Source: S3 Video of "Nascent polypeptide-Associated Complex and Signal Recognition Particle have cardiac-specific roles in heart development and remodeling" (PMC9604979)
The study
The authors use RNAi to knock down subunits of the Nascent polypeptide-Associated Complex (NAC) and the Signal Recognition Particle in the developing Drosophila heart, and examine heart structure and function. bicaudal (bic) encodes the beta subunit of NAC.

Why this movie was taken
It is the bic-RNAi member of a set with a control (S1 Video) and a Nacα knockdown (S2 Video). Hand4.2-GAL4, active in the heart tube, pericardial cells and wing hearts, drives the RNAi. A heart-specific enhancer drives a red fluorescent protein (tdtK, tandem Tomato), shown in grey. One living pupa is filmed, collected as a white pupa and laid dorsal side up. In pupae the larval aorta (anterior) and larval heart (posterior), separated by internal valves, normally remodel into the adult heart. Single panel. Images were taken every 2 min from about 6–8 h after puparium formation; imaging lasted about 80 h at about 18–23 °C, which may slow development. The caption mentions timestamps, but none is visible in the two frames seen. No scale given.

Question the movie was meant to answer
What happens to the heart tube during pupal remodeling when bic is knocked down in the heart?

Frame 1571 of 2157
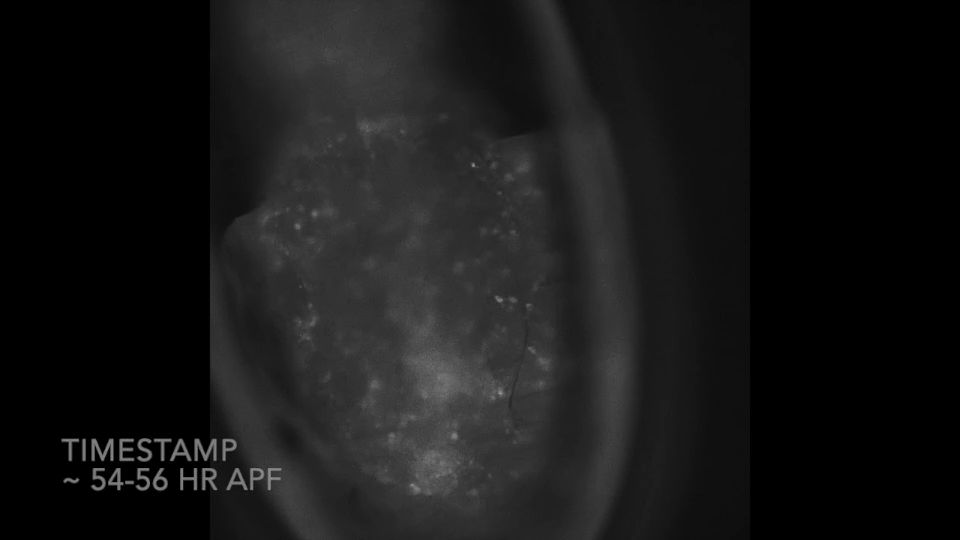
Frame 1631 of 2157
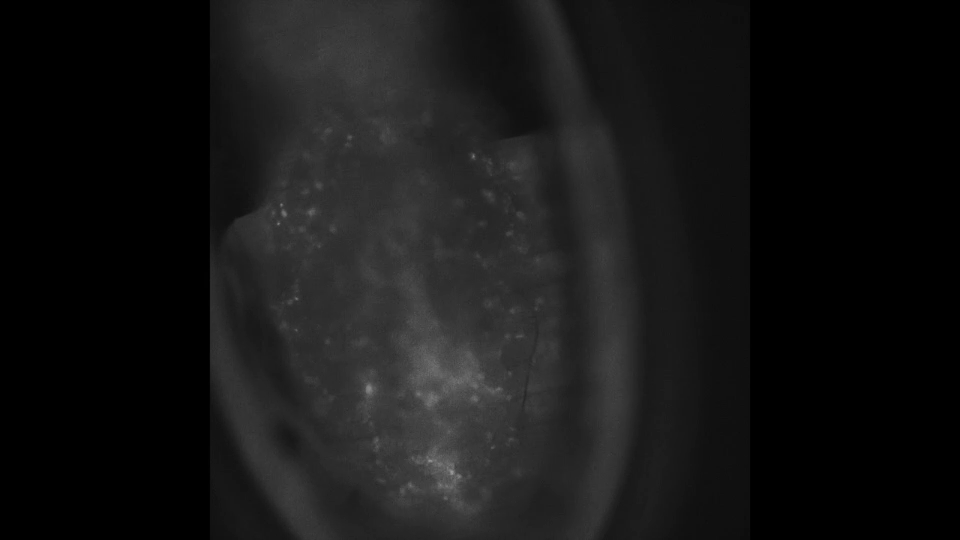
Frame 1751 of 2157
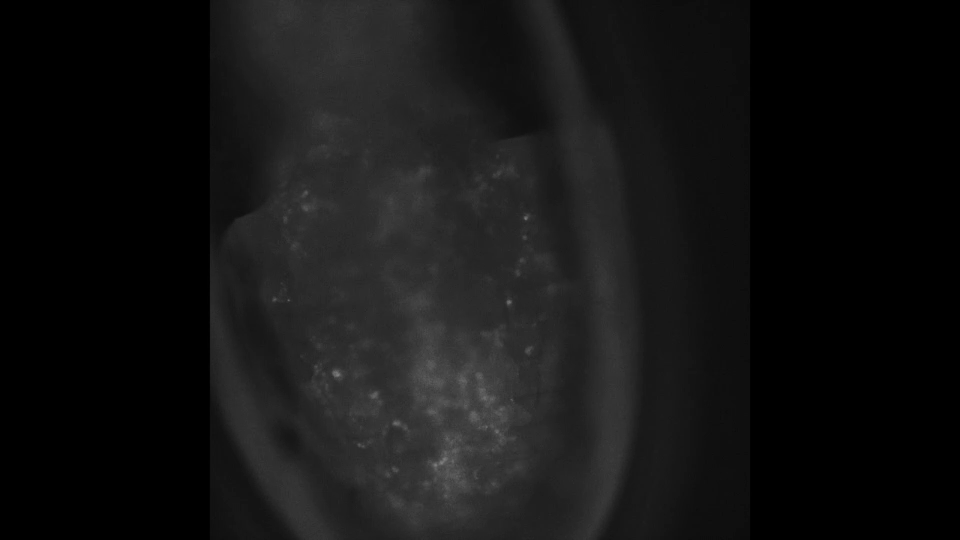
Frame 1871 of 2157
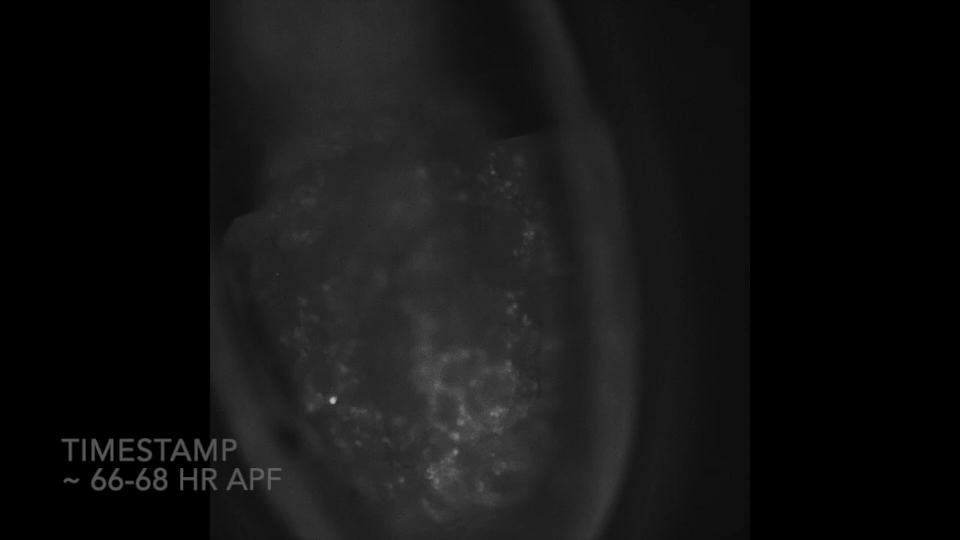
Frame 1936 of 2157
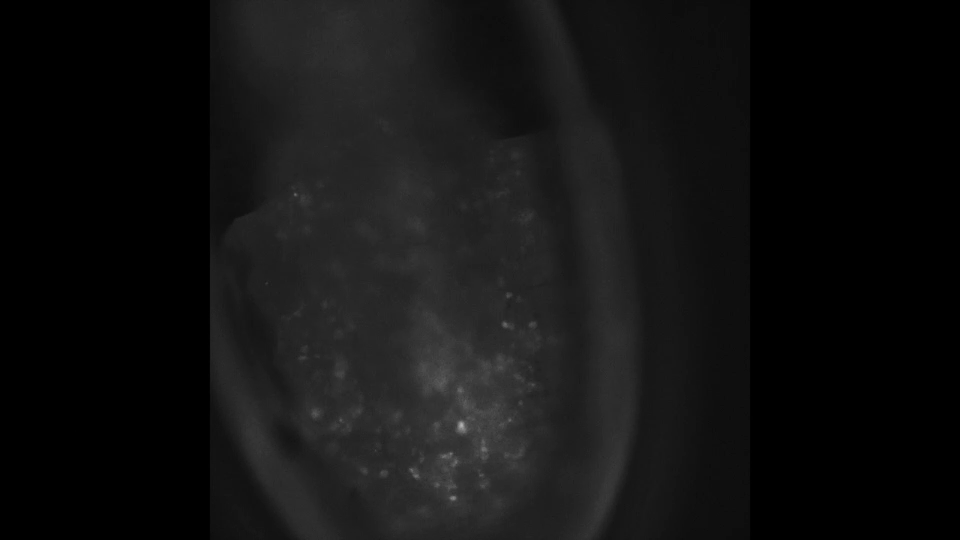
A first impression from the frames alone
No adult heart tube returns by the age when the control has a complete one. Seen: from frame 1540 to the end there are only loose granules and a changing midline haze, with no stable paired walls or lumen. According to the notes, the control shows paired walls from about 54-60 h and a continuous tube by 70-72 h. Inference: larval cardiomyocytes that should survive and remodel were lost or failed to rebuild, so the beta subunit of NAC appears necessary for heart survival or remodeling. One animal per genotype, and no cell death was seen directly.

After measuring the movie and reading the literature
No heart tube re-forms in bic knockdown pupa
In one film of one fly pupa with the gene bic turned down in its heart, no rebuilt heart tube is seen by the end, as the authors already reported; how the heart is lost is not shown, and the pupa may have been younger in development than the control it is compared with.

In a normal fly pupa the larval aorta is rebuilt into the adult heart. Does this happen when bic, the beta subunit of NAC, is knocked down in the heart?

What the film cannot test comes first: it has no cell-death marker, no depth imaging, and one animal that is not followed to adulthood.

What is seen: the larval tube is clear early in the bic movie. Later, no paired walls or lumen appear in any of 12 full-field frames, 6 crops or 5 averaged views. The Nacα knockdown movie also lacks a tube, and the control movie has one: wall segments from about frames 1601-1641 and a continuous tube by about 2061-2105. So the pattern fits in 3 of 3 movies, one per genotype.

The measurements are mixed. A midline contrast score is intermediate in bic, because bright granules mimic a ridge. A score for long bright segments gives false positives in 3 of 11 late bic frames and in Nacα, and misses early control walls. Averaging over about 3.4 h, which removes moving granules, separates bic (0-61 in 6 of 6 windows) from the late control tube (609-736 in 2 of 2), though Nacα still scores falsely. Synthetic walls of 10% contrast were detected in 5 of 5 bic windows, but 5% was not reliable. The verdict of absence therefore rests on inspection, supported by the long average.

Two cautions apply to the comparison. The control brightens 2.9-fold at frame 1805, although its walls are visible before. And staging is uncertain. Head eversion is about 1.9 h later in bic; aligned on that, the film does reach the control's complete-tube age at frame 2117. Yet control bristles darken near frame 1850, Nacα flank bristles appear near 1981-2021, and none is recognised in bic by the end. The clocks disagree, so a developmental match is not shown.

The conclusion does not depend on this film. The paper shows adults without a heart in 2 of 2 bic RNAi lines (Figs 1C, S2C), prints stills of this movie (Fig 1F) and states the result in the S3 caption. That largely settles delay as a rival.

Mechanism remains inferred. The paper calls it histolysis; DIAP1 did not restore the heart after Nacα knockdown (S6), and no bic version was seen. Failure to survive and failure to rebuild are not separated.

The nearest other result is heart loss after ribosomal-protein knockdown with the same driver (PMC12698088). The finding is real but is the paper's own headline; only the staging caution is added.

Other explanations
1) Developmental delay, the tube being still to come. For: eversion about 56 frames (1.9 h) later and no bristles recognised by the end. Against: on the eversion clock the film does reach the control's complete-tube age (frame 2117); adults of this line have no heart. About 5% as the full explanation; about 50% that it contributes to the late contrast.
2) Tube dim, deep or out of focus. For: fading, overlying granules, control-only late brightness rise, sensitivity limit of 5-10%. Against: control walls precede the rise; adult dissections. About 3%.
3) RNAi off-target. Against: second bic line and partner Nacα KK line agree. For: a second Nacα line (GD v36017) kept a heart, though dysfunctional. About 3%.
4) Sick or dead pupa. Against: granules still rearrange and adults of this genotype are shown; this pupa's survival is unknown. About 4%.

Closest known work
PMC9604979 (opened): the same result from the same movie, plus adult dissections and a second bic line. Left as new: only the caution that the bic movie is not clearly stage-matched to the control.
PMC12698088 (opened in passages): same driver, ribosomal-protein knockdown gives no or partial heart tube (RpL3, RpL26, RpL36A, RpS15Aa); different genes, same kind of phenotype.
PMC4855724 (opened in passages): live imaging of pupal muscle death in which the heart survives; different tissue and genes.
PMC10744189, PMC3143160: not opened, search openings only.

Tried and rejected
Straight-line contrast: bic intermediate, not near zero. Single-window elongated-segment score: false positives in bic (3 of 11 late frames) and Nacα, false negatives in control at 1601-1721. Dark-ridge area: driven by granule texture in bic. Bristle count: detects control, misses most Nacα bristles. Raw frame difference: scales with contrast; the normalised correlation was used instead. Control tube as a display effect: rejected, walls precede frame 1805. My first wording that the bic pupa had 'probably not reached' the control's stage is narrowed, because eversion and bristle clocks disagree.

